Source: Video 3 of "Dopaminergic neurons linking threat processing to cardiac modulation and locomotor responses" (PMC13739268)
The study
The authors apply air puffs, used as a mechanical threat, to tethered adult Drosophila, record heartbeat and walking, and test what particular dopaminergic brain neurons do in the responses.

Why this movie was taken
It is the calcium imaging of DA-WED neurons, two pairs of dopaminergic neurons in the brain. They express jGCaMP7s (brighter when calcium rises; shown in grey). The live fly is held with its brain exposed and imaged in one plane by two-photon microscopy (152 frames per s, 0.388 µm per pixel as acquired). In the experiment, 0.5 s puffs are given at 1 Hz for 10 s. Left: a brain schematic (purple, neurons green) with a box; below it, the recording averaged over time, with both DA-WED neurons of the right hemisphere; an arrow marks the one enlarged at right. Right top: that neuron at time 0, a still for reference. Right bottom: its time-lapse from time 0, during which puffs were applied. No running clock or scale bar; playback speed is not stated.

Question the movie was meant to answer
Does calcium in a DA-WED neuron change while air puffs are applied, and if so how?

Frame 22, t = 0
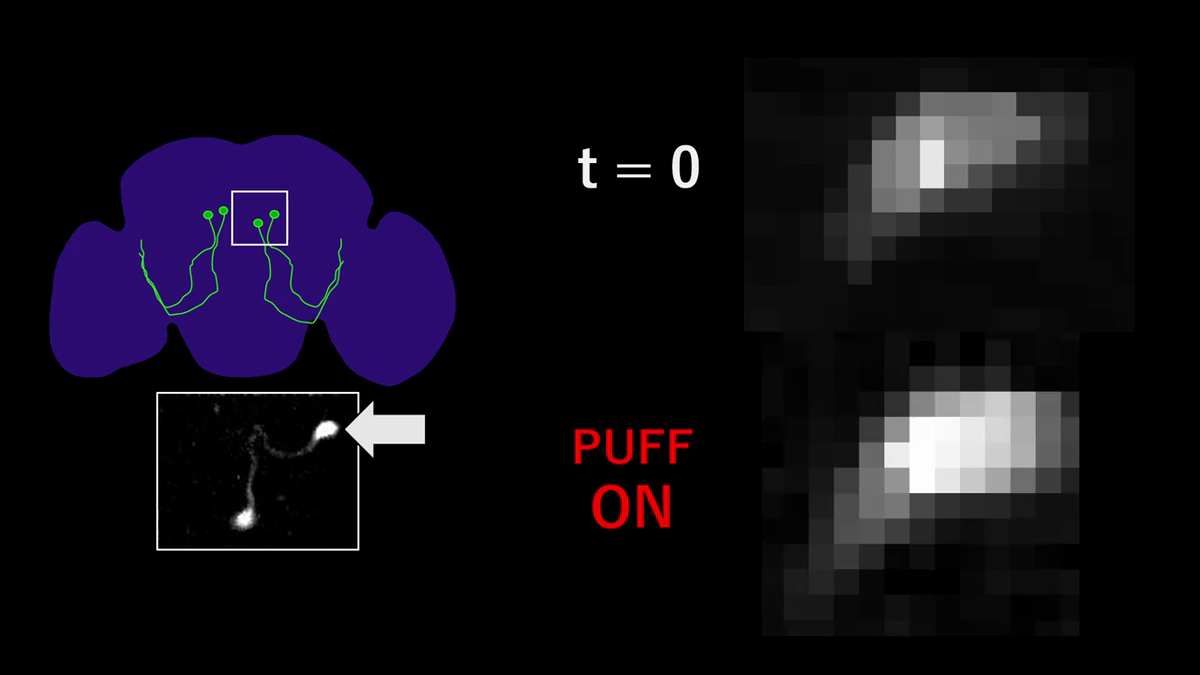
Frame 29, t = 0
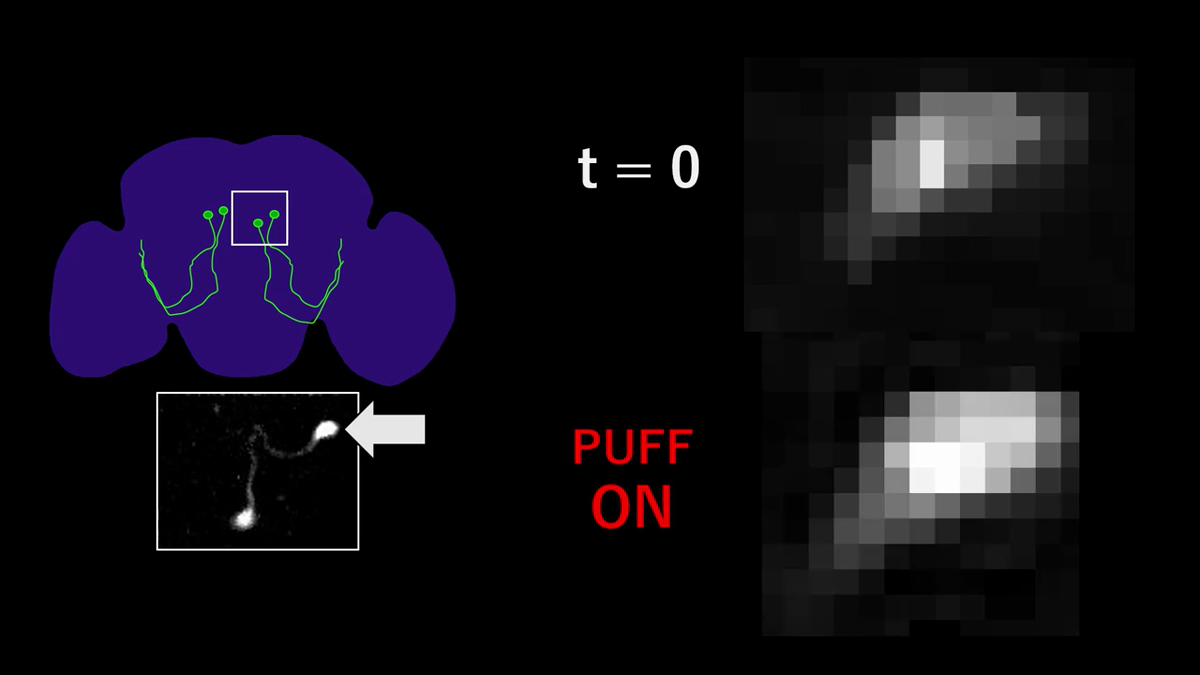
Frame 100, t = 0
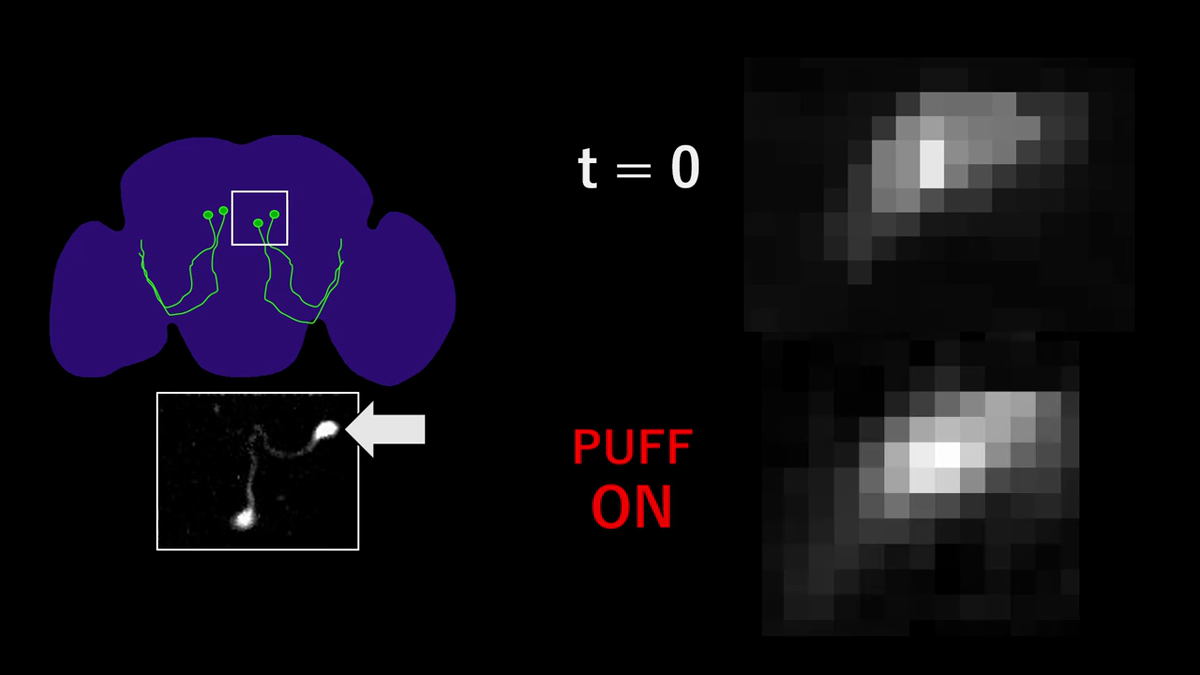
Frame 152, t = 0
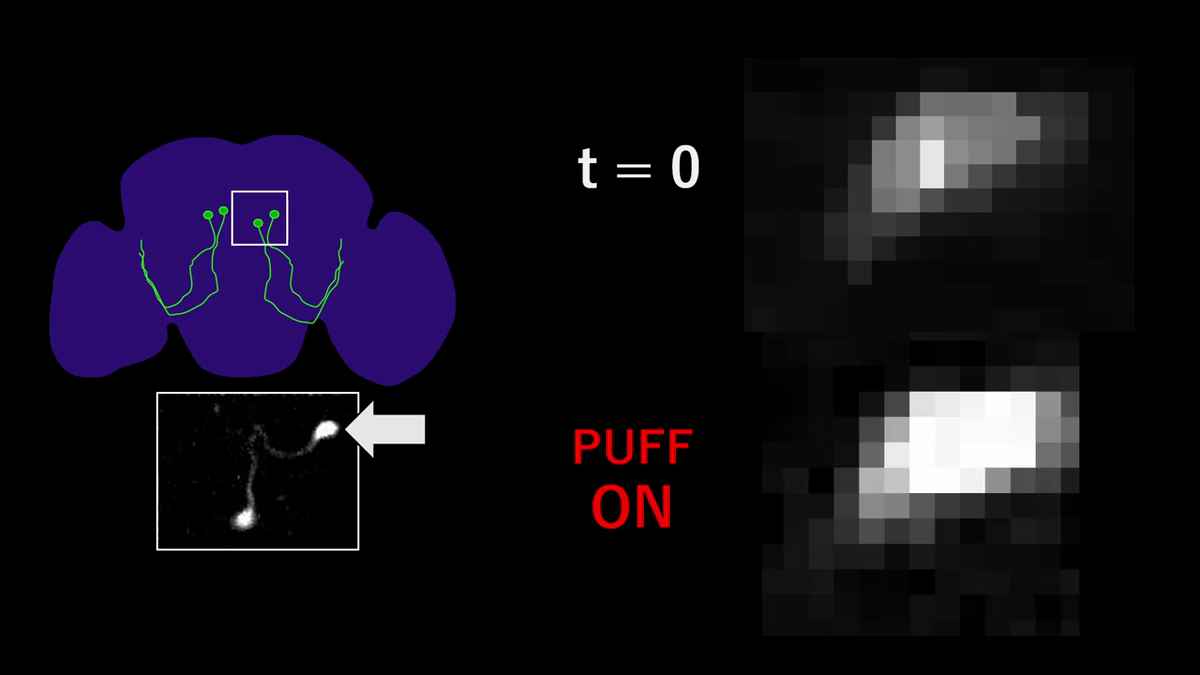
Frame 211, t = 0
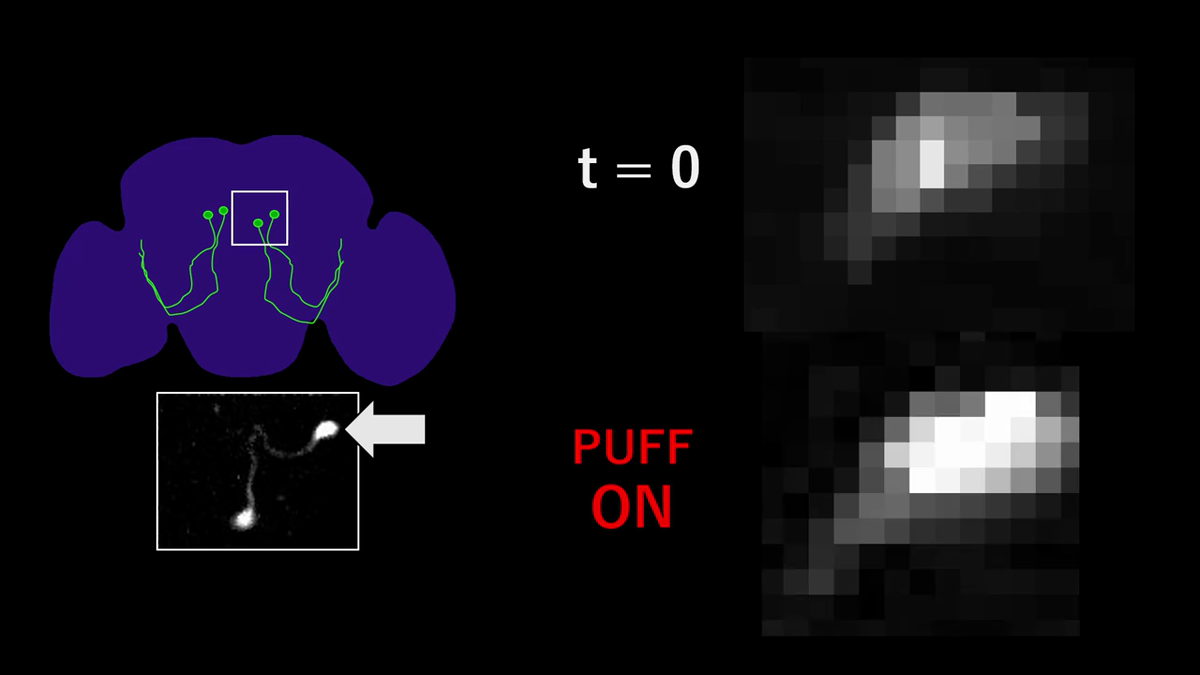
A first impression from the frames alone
The neuron gives a pulse for apparently every puff while the floor between pulses rises and peaks stay level. Seen: after the marker the soma brightens to about twice rest, then rises and falls about every 30 frames, ten rises in all. Troughs climb from about 1.4 to 1.6-1.7 times rest, mostly over the first few pulses, and peaks stay near twice rest. Inference: the cell follows each gust and also carries calcium forward, so a dopaminergic neuron could hold a running trace of repeated threat. The pattern is ambiguous because peaks sit at the top of the display range. Either each puff adds less calcium as the train goes on, or peaks rise in parallel with the floor and are clipped. These alternatives mean opposite things (depressing increments or additive accumulation). Sensor summation alone could also lift the floor.

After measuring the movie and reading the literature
Puff pulses in one neuron: probably movement
In one fly dopamine neuron, brightness drops abruptly after each of nine complete air puffs, too fast for the calcium sensor used, so the per-puff pulses are probably mostly movement on top of a calcium rise that soon levels off; the movie has no control that could prove this.

The decisive control is absent: this movie has no calcium-insensitive colour and no second focal plane, so the cause of the pulses cannot be proved. What follows concerns one neuron and nine complete puffs.

Air puffs are a mechanical threat to a fly, and the paper asks whether DA-WED dopamine neurons respond. The first reader saw this neuron pulse with every puff while the level between pulses crept up, and proposed a running trace of threat.

The pattern is in the pixels. Brightness repeats every 29.5-29.75 frames, beyond all shuffles; a tenth rise is cut short by frozen frames. Many pixels are clipped at white, so I fitted a moving template that allows for clipping. Corrected, pulses 1-9 stay at 1.67-1.76 times rest and the floor climbs from 1.33 to 1.54, mostly by puff five. Clipping does not hide peaks rising with the floor.

Are the shrinking increments calcium? Brightness falls between the same two phases in nine of nine cycles, with a pooled time constant of 1.46 frames, about 0.05 s if a cycle is 1 s, and stops at a flat floor well above rest. Even the faster sensor jGCaMP7f took 277 ms to halve in a published recording. The cell sits lower in the picture during the pulse in nine of nine cycles, and in the two falls viewed frame by frame its outline changes with brightness. A similar drop precedes the marker. I infer that puffs shift or deform the cell in the single plane.

Several measurements go against this. The shift is only about 0.6 pixel; brightness hardly follows vertical position (r=0.05); removing position leaves the rhythm; on average brightness starts to fall about two frames before the position changes; and width shows no defocus. Simple sensor summation fits the whole trace slightly better than a square pulse on a plateau. I hold movement as the main cause of the pulse at about 65%, with depressing calcium increments at about 15%.

The raised floor is probably calcium, though its size depends on an unstable rest period. The paper reports a steady increase and return in under five seconds, with 19 cells from six flies recorded. The early levelling and return argue against a lasting count of threats. The same laboratory reported a rise and a strong 1 Hz component under the same train in Tachykinin neurons.

No figure could be opened, so Figure 4f may show the ripple. Verdict: the observation holds in one cell, its floor is already reported, and its per-puff part is probably an artefact.

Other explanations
A. Per-puff calcium with additive accumulation, peaks hidden by clipping (about 3%). For: clipping is real. Against: corrected pulses 1-9 stay at 1.67-1.76.
B. Per-puff calcium with depressing increments as the main account (about 15%). For: increments shrink from 0.67 to about 0.25; the rhythm survives removal of position. Against: without the first puff p=0.07; the first increment is measured from rest and later ones from a raised floor; 9 of 9 falls are abrupt.
C. Sensor summation of identical pulses (about 10%). For: the best tested single decay, 20 frames (0.67 s), gives R2 0.41 and nearly level pulses, better than a square pulse plus plateau (0.35), a result against my reading. Against: a slow decay of 72 frames (my assumed value) gives R2 -0.05, and neither makes a 1.5-frame fall to a flat floor.
D. Everything, floor included, is movement (about 10%). For: rest was measured while the cell was also moving, and floor 4 dips when the cell is most displaced. Against: floors stay near 1.5 with modest displacement in the gaps, and the paper reports activation across its 19 cells from 6 flies.
E. Noise or encoding: rejected, since the rhythm exceeds every shuffle.
The accounts overlap, so the percentages are for the main cause.

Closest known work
Nearest, opened: PMC10345120, same laboratory and same 500 ms, 1 Hz, 10-puff train. Tachykinin neurons' signal 'kept rising while air puffs were repeatedly applied' and spectra had an 'exceedingly strong signal around 1 Hz'. Differs in cell type and sensor (mainly jGCaMP7f). Left as new: only the per-puff form in one DA-WED cell, which is probably movement.
PMC13739268 (source, opened in passages): same cells and puffs; steady rise and return in under 5 s.
PMC10060165 (opened): sensor kinetics, jGCaMP7f half-decay 277 ms.
PMC9518861 (opened): movement gives large fluorescence changes even with calcium-independent fluorophores in a moving worm.
PMC2603598 (abstract only): mushroom body responses to airflow.
PMC13277833 (abstract only): worm neurons that integrate repeated aversive stimuli.

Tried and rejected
Clipping as the cause of level peaks: rejected by the censored fit. Depressing-impulse models helped only at long time constants and never beat the undepressed 20-frame model. Square pulse plus plateau: R2 0.35, below 0.41 for single-exponential summation, so overall fit does not favour movement; the abrupt fall does. In-plane shift alone: 13% of variance, rhythm remains. Defocus seen as wider minor axis: not found. Movement speed over phase 18-24: the script stopped before this was computed and no result is claimed. Video 2 as a GFP control: heart-region GFP dims after puff onset (lower blob 76 before, 62 in the first 40 frames), the opposite sign and a different tissue, with heartbeat changes; uninformative. Frames 1-5 as the tail of an earlier puff: the drop is about one period early; untestable.

